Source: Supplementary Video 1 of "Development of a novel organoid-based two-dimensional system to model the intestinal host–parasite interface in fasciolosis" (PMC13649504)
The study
The authors grow flat epithelial monolayers from human duodenum organoids (ODMs) on transwell inserts, add newly excysted juveniles of the liver fluke Fasciola hepatica (FhNEJ) on the apical side, and study the parasites and the epithelium together.

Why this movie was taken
To watch FhNEJ on the monolayer in real time and check their condition in the co-culture. Seven days after seeding, 25 FhNEJ were added to a small transparent insert (0.3 cm2). Bright field (grey) is overlaid with SpyDNA555 (orange, channel printed as TMR), which the authors say labels dead host cells; no parasite dye is mentioned. It is one view stitched from 4×4 tiles (10× objective), at 37 °C and 5% CO2, one image every 5 min. The caption says 0 to 16 h after adding FhNEJ; the printed clock in this file runs from 0 to about 12 h 5 min. Scale bar 1000 µm. There is no parasite-free control panel.

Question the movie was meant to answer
What do the juveniles do on the epithelial monolayer over these hours, and what happens to the monolayer and the orange signal?

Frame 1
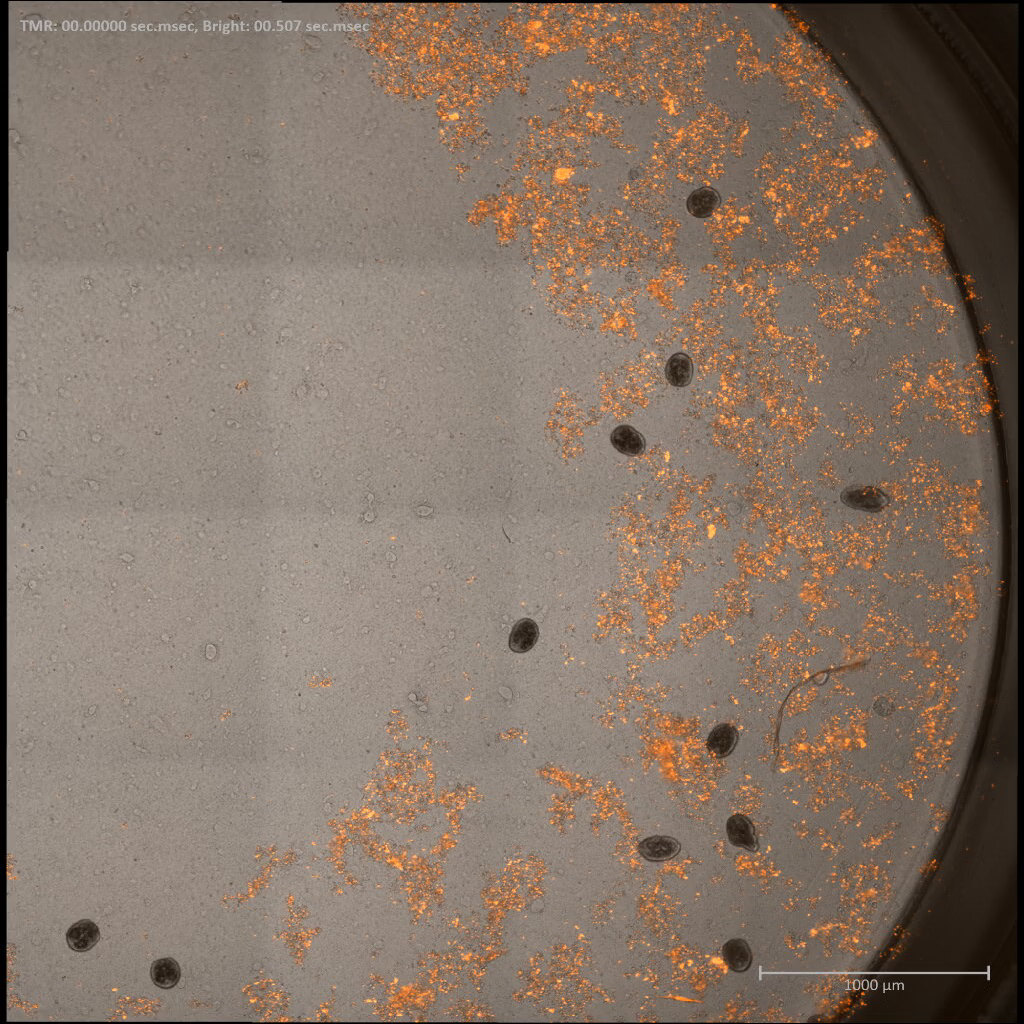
The system is a human duodenal epithelium grown flat from organoids, with its apical side up, facing juvenile liver flukes at the stage when they would normally leave the gut. In a host, juveniles excyst in the duodenum and cross its wall within hours, using muscular body movements, two suckers and secreted proteases such as cathepsins. The epithelium resists with tight junctions, mucus and renewal, shedding spent cells apically. The experiment asks whether the juveniles stay active on this barrier, and whether they damage or cross it.

At the start, eleven of the 25 juveniles lie in view, mostly contracted into dark ovals about 150–200 µm long, dense with internal tissue and probably gut contents; a few are slightly more elongated. One still frame cannot show whether they are moving. The epithelium looks continuous toward the insert's centre, with scattered rounded outlines that may be swollen or extruding cells, though cell borders are not resolved here.

SpyDNA555 already marks extensive granular patches toward the insert wall, including many far from any juvenile. This death therefore probably predates the parasites, perhaps as shed cells gathered at the periphery. SpyDNA dyes can also enter living nuclei, so the dead-cell reading rests on the authors' interpretation. Later changes must be judged against this high baseline.

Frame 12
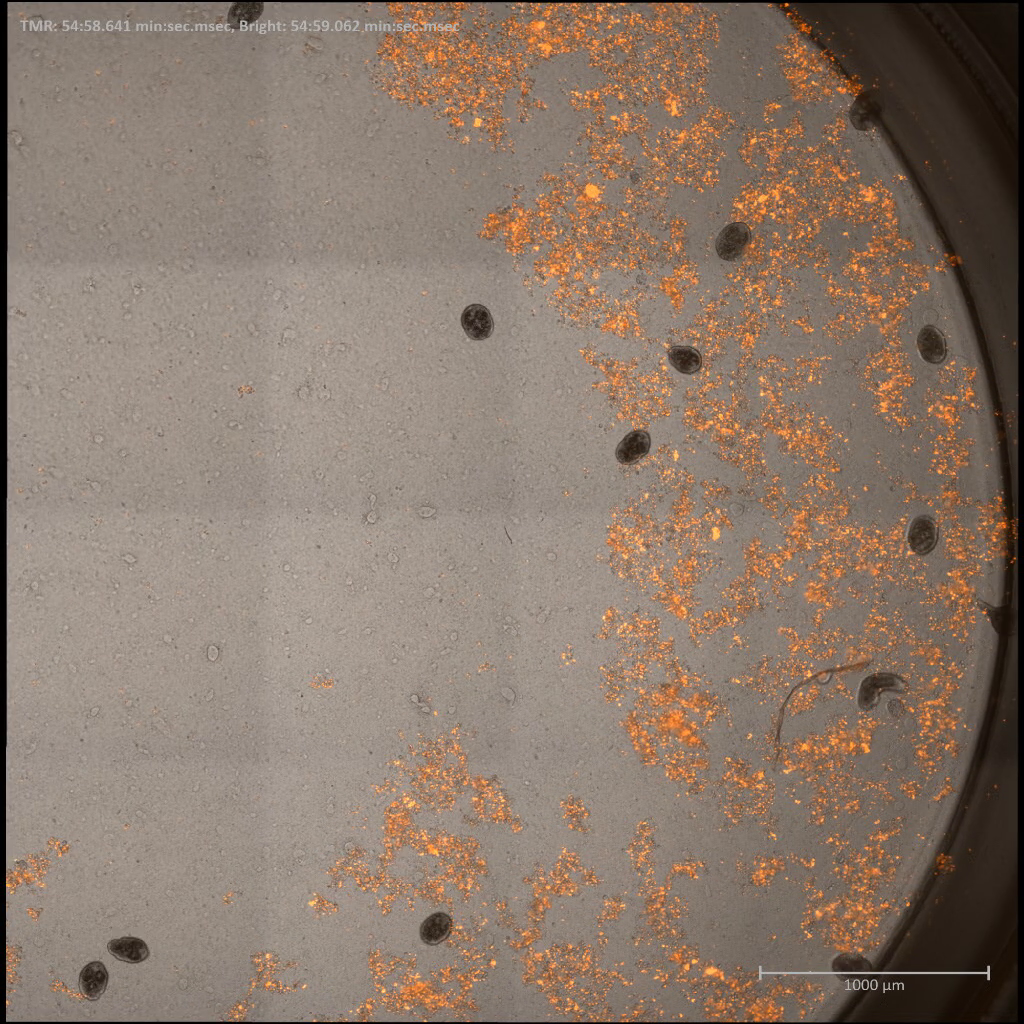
The juveniles are alive and crawl in bouts, so their dark oval shape is a resting or contracted posture rather than a sign of poor condition. Several relocate by hundreds of micrometres between images and stop again, and one is now strongly bent near the wall. Two near the inner edge of the debris stay within about 50 µm of their start, turning in place. Fourteen are now visible, some against the insert wall, so animals must have entered from outside the view; identities cannot be followed reliably at 5 min intervals.

The SpyDNA-positive patches are mostly rearranged. One bright clump and its neighbours slid together by more than 100 µm between roughly 10 and 15 min, then stayed put, after a juvenile had lain at that patch's edge. Passing worms probably push loosely attached material, supporting the shed-cell idea. Summed signal also rises by about 15% within this hour, and patches that do not move brighten too, so material already dead is probably still taking up dye; new death cannot be excluded. Toward the centre, many rounded epithelial outlines keep their places, and no breach or crossing is visible. Active movement could be exploration or a search for an exit.

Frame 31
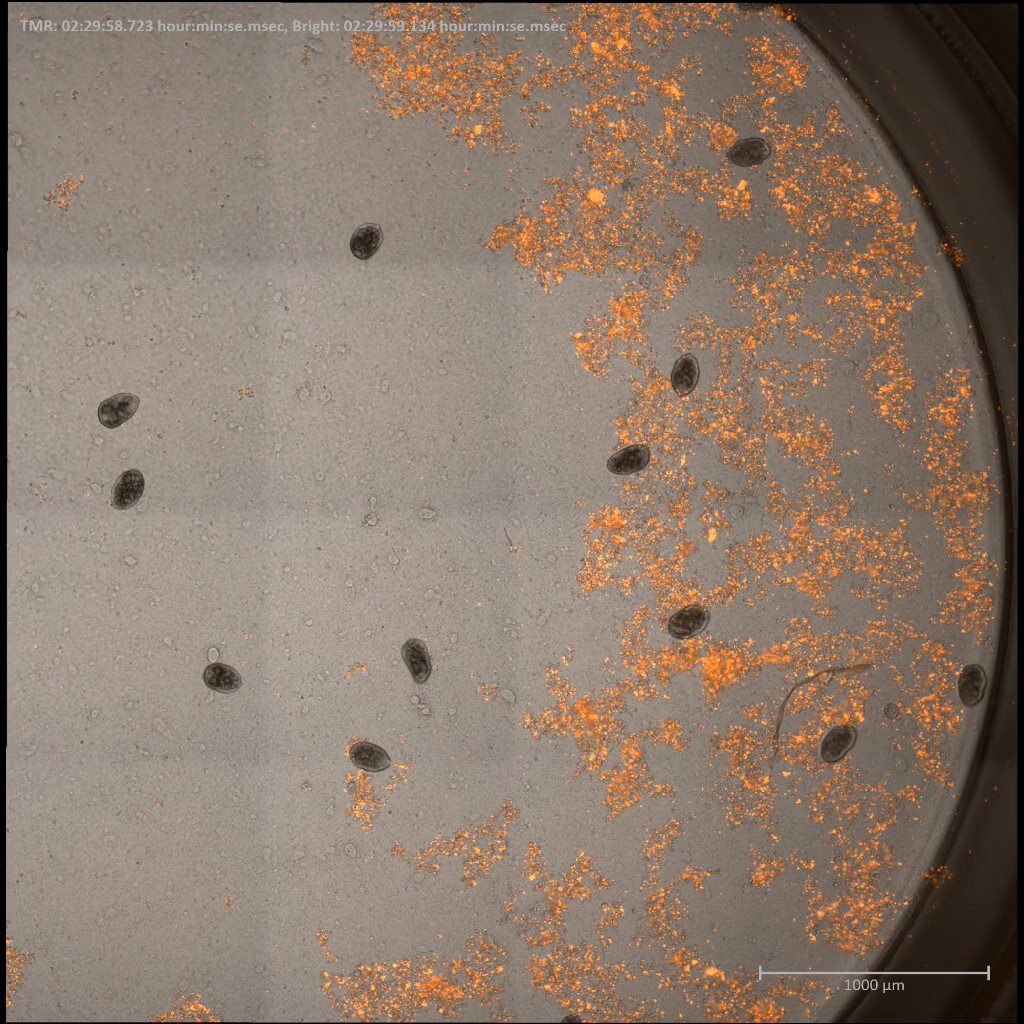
The juveniles now spread onto the open monolayer and act as small ploughs. They alternate long, thin crawling with contracted rest; six lie on the debris-free central epithelium, where only one was clearly settled before. Body-wall muscle probably powers this, with suckers giving grip, as described for juveniles on mouse intestinal cells (PMC9555655). The two near the inner debris edge still stay local, though one strayed about 150 µm and came back, so the animals differ in activity.

SpyDNA-positive material is moved over much longer distances than before. A large patch holding a juvenile at about 1 h 40 min ends up several hundred micrometres away by now, while another is packed into a dense mass with a worm against it. One small patch apparently travels over 1 mm. Neighbouring patches stay put, arguing against general fluid drift and strengthening the loose shed-cell reading. Summed labelling is now nearly a quarter above the start, again partly because unmoved patches brighten, so dye uptake and new death cannot be separated. No clear new labelling surrounds the worms on the central epithelium, and no hole is visible, although small leaks or junction damage would not show.

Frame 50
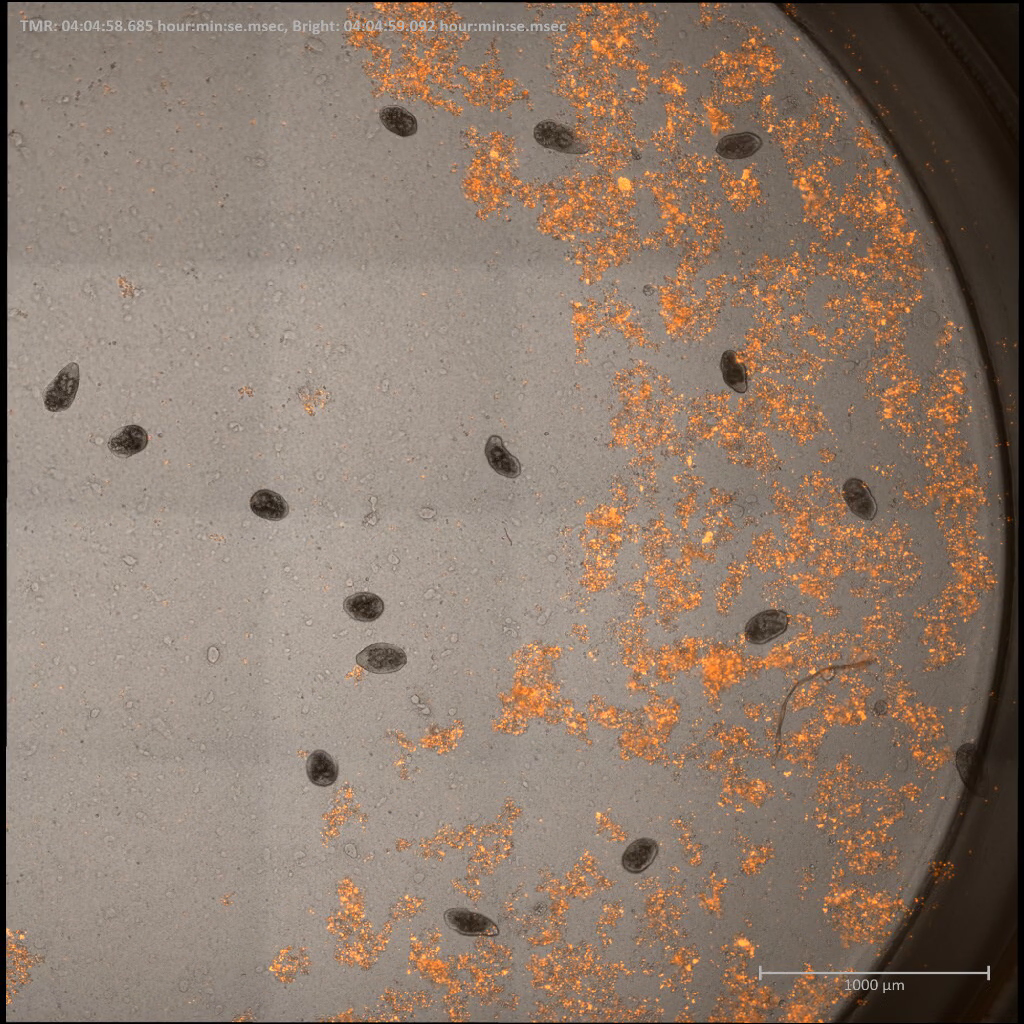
The juveniles keep ranging over the epithelium four hours in, with no sign of losing condition or of leaving through it. Sixteen are in view, at least seven on open monolayer. Their ends taper and narrow between rests, as expected when circular and longitudinal muscle act in turn. Staying put seems to be a phase rather than a fixed trait, since both worms that lingered at the inner debris edge have left, while another among the outer patches barely shifts yet changes posture. Worms that meet soon part, so they do not aggregate.

Their traffic still reshapes the SpyDNA-positive material. One patch with a worm on its edge at 3 h 50 min jumps over 200 µm toward the centre between 4 h and 4 h 05 min. A small labelled cluster appears on the central epithelium between 3 h and 3 h 05 min, fully formed, just as another labelled patch vanishes over 1 mm away; it is probably dropped debris rather than cells dying in place. Other rounded outlines hold their places after worms pass nearby, so the surface appears to withstand this traffic without visible holes. Summed labelling is now about 30% above the start, but its climb is levelling off, as dye loading toward saturation would do.

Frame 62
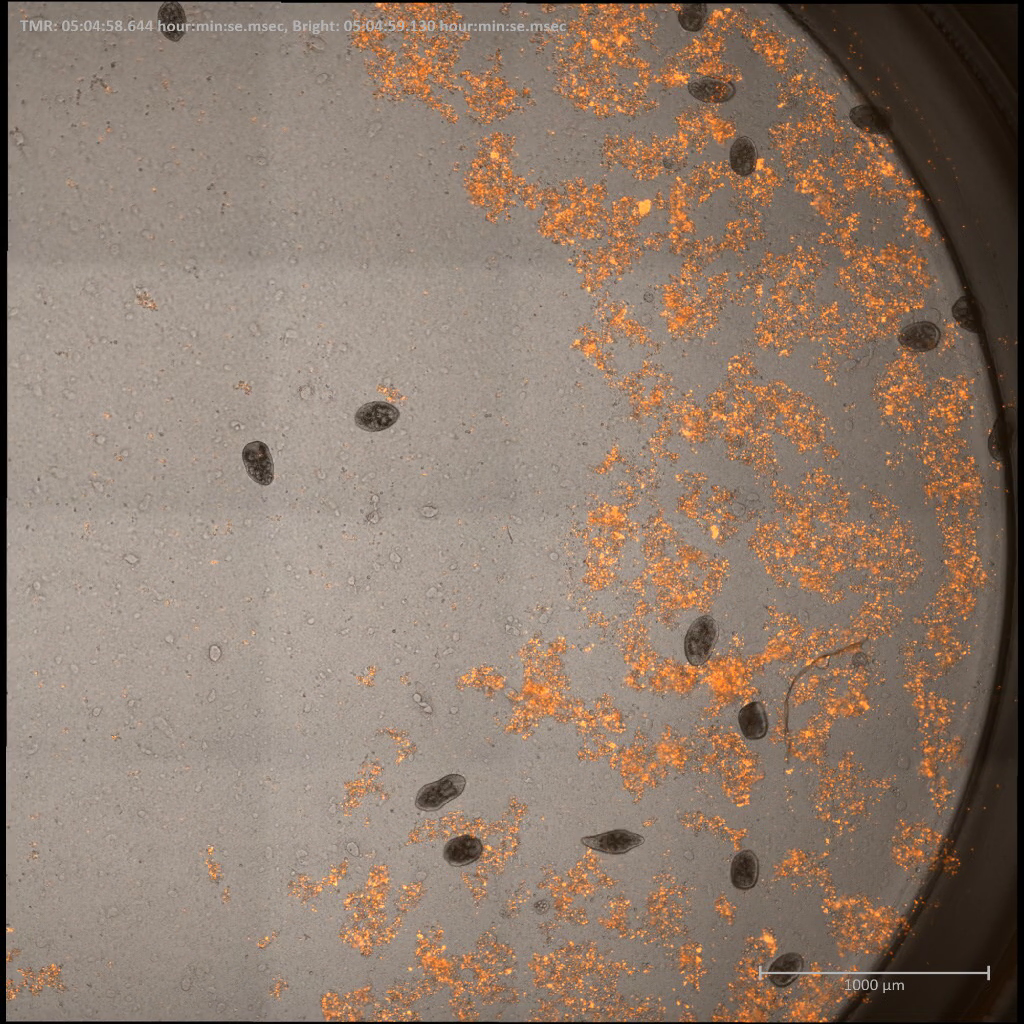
The juveniles keep roaming and resting after five hours, but fewer now occupy the open monolayer: about eight lay there an hour ago, and only three or four remain. Others lie among the SpyDNA-positive patches or against the wall. Since animals enter and leave the view, this could be chance redistribution rather than wall-seeking. At about 4 h 25 min two worms stretched thin, one to roughly 300 µm, and two that touched ten minutes earlier had separated, so muscle function looks intact.

The small labelled cluster on the central epithelium behaves as loose material. It lies about 300 µm away beside a worm, while a rounded outline persists at its former place. Another clump joins a larger patch between about 4 h 25 and 4 h 35 min, after a worm lay against it. Patches are thus carried and merged, and total labelling is flat over this hour.

The central epithelium itself is changing slightly. Fine dark granules there are at least half again as many as at the start, and faint labelled specks have about doubled. They could be shed or dying cells, scattered debris or worm waste. Many central outlines stay fixed and no hole appears.

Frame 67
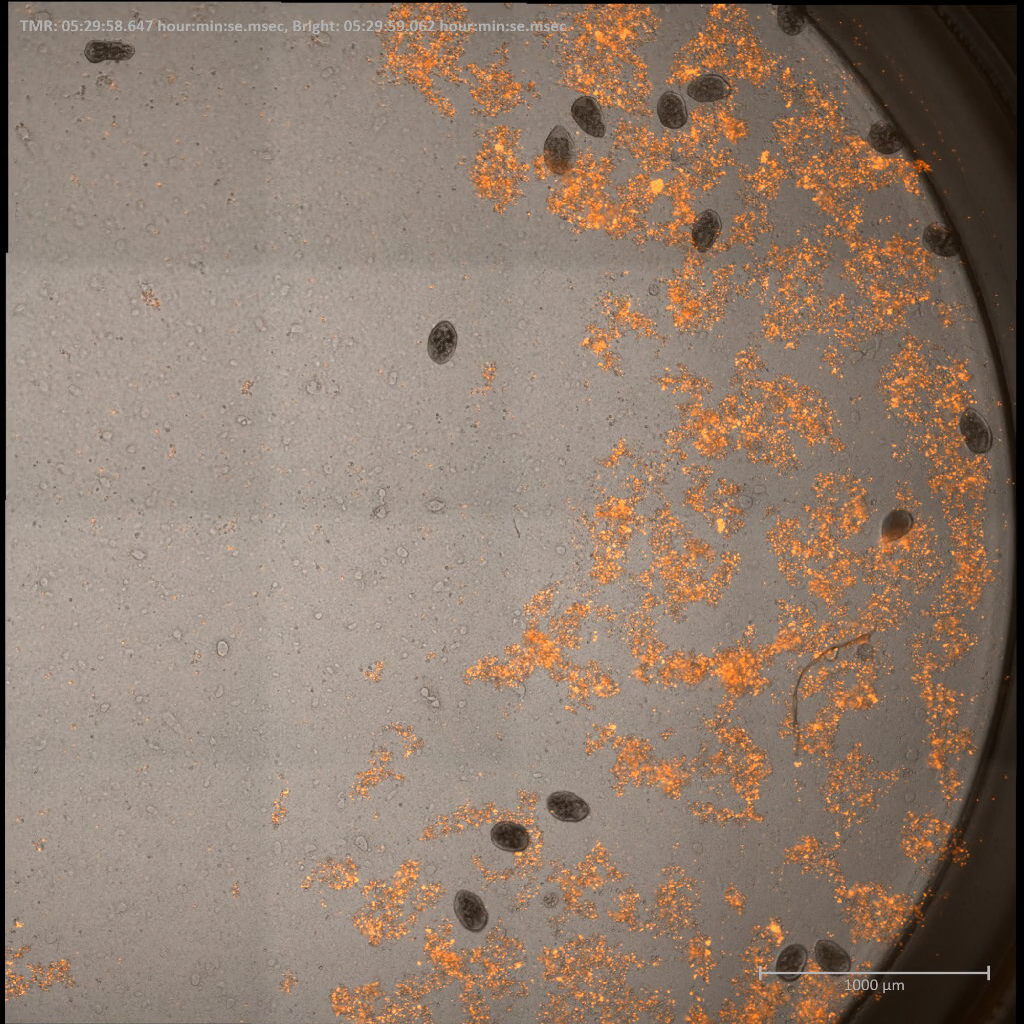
The juveniles keep switching between rest and travel, and their crawling now breaks labelled patches apart as well as merging them. A juvenile on the central epithelium holds one spot from about 5 h 15 min, while most others change place. At about 5 h 25 min two were pinched in at one end or mid-body, probably as circular muscle tightened locally. Seventeen are in view, as before.

The SpyDNA-positive strand joining two inner patches has parted by 5 h 10 min, when a worm lies on the lower patch, and at 5 h 15 min a worm lies in the gap. Minutes later a worm sits on the neighbouring patch, which loosens again once it leaves. The small central cluster is carried roughly another 400 µm, strengthening the loose-material reading.

Nearby rounded epithelial outlines keep their arrangement, and the gaps show grey surface resembling the surrounding monolayer, with no obvious hole. Total labelling is redistributed without a clear increase, and no new patch marks a worm's resting place. That argues against abrupt killing beneath worms, although the scattered specks and granules on the central epithelium leave slower loss of cells open.

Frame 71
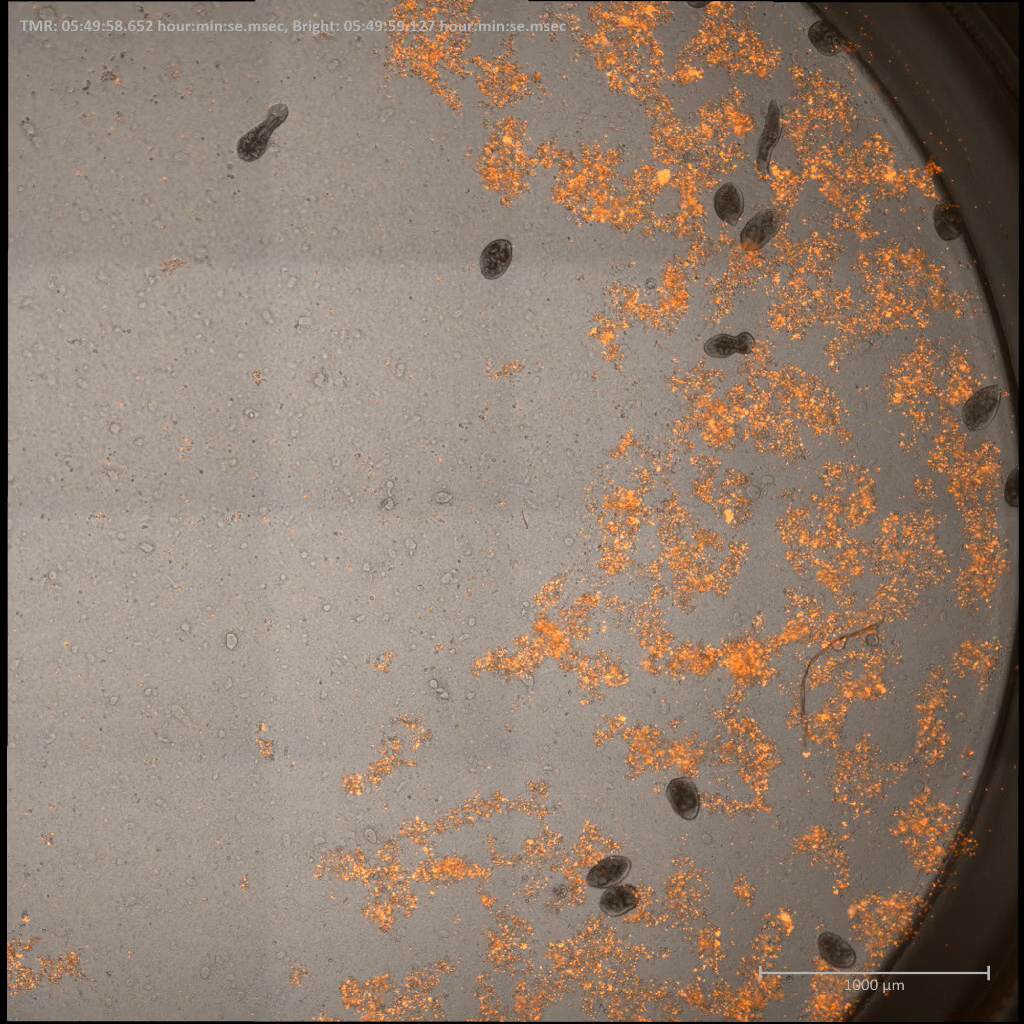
The juveniles remain mobile, and the one holding its spot on the central epithelium has resumed travel, so its stillness was another resting phase. It left between about 5 h 35 and 5 h 40 min and now lies nearly 400 µm away. Two others are stretched to roughly 300 µm and a third is pinched at mid-body, consistent with body-wall muscle still working well.

A SpyDNA-positive band along the wall split between about 5 h 40 and 5 h 45 min, as a worm appeared at the wall nearby. In the last five minutes a patch recently used by several worms was drawn into a denser streak, and a small cluster shifted almost 300 µm with no worm beside it in either image. A worm passing between images is the likeliest cause, because the rounded epithelial outlines around it kept their arrangement. The insert wall, epithelium and debris do shift together by about 50 µm in these 20 min, so the insert itself has moved; only displacement beyond that can be credited to worms. Labelling shows no clear increase, and no hole is visible.

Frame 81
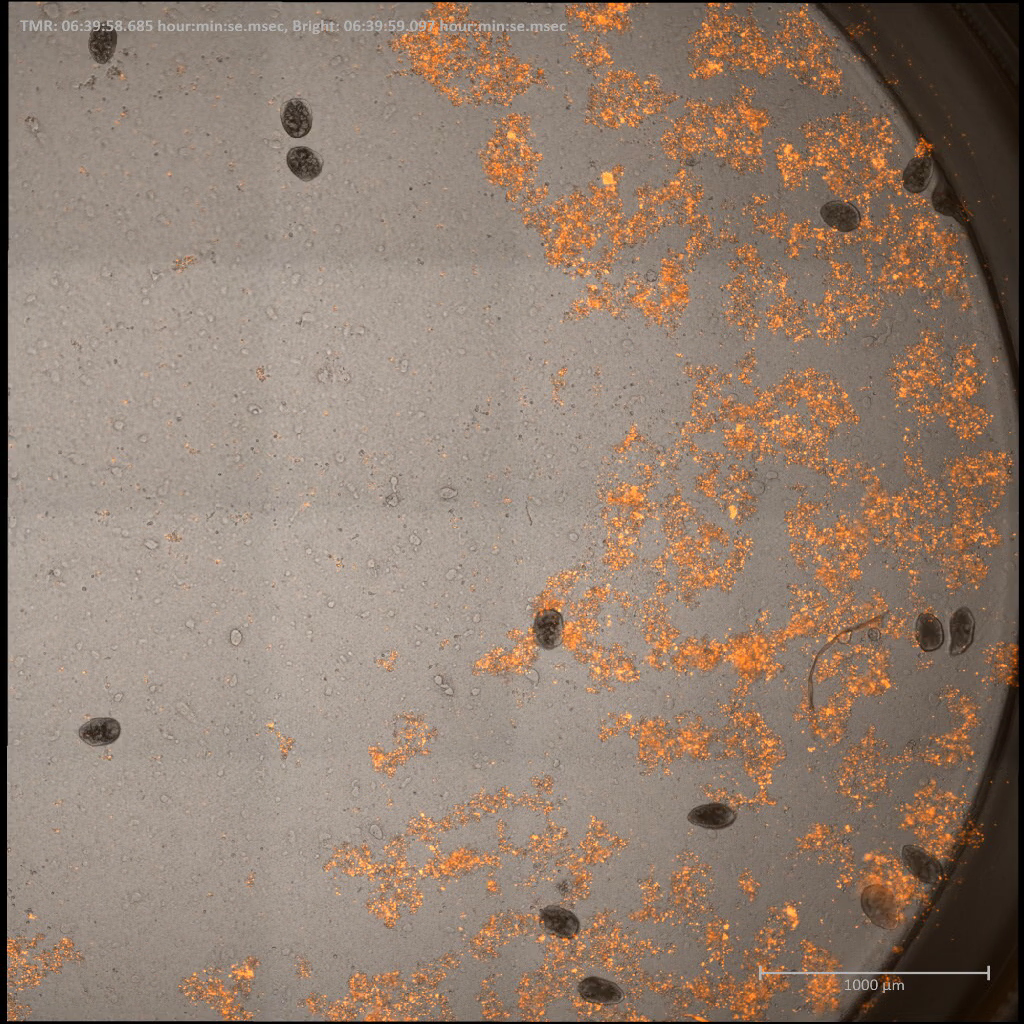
The juveniles keep remodelling the loose material without visibly opening the epithelium. Between about 6 h and 6 h 05 min, a SpyDNA-positive patch and its bright clump shifted over 200 µm toward the insert's centre while two worms appeared at its edge, then stayed near there. In the last ten minutes, a worm resting beside another patch moved into it and now occupies a gap between its halves, catching the ploughing in progress. By 6 h a labelled cluster lies on formerly clear epithelium, and at 6 h 10 min a worm's end lies against it; worms probably brought it from outside the view.

Signal overlaps one worm near the wall now, as it briefly did others around 6 h. Debris above, below or stuck to them is more likely than dying worms, since no labelled worm remains at those earlier sites. Four juveniles rest on the open monolayer, where one was stretched thin at about 6 h 25 min. Central rounded outlines keep their arrangement, and total labelling is steady, but fine dark granules keep accumulating among the outlines, reaching about twice the starting number.

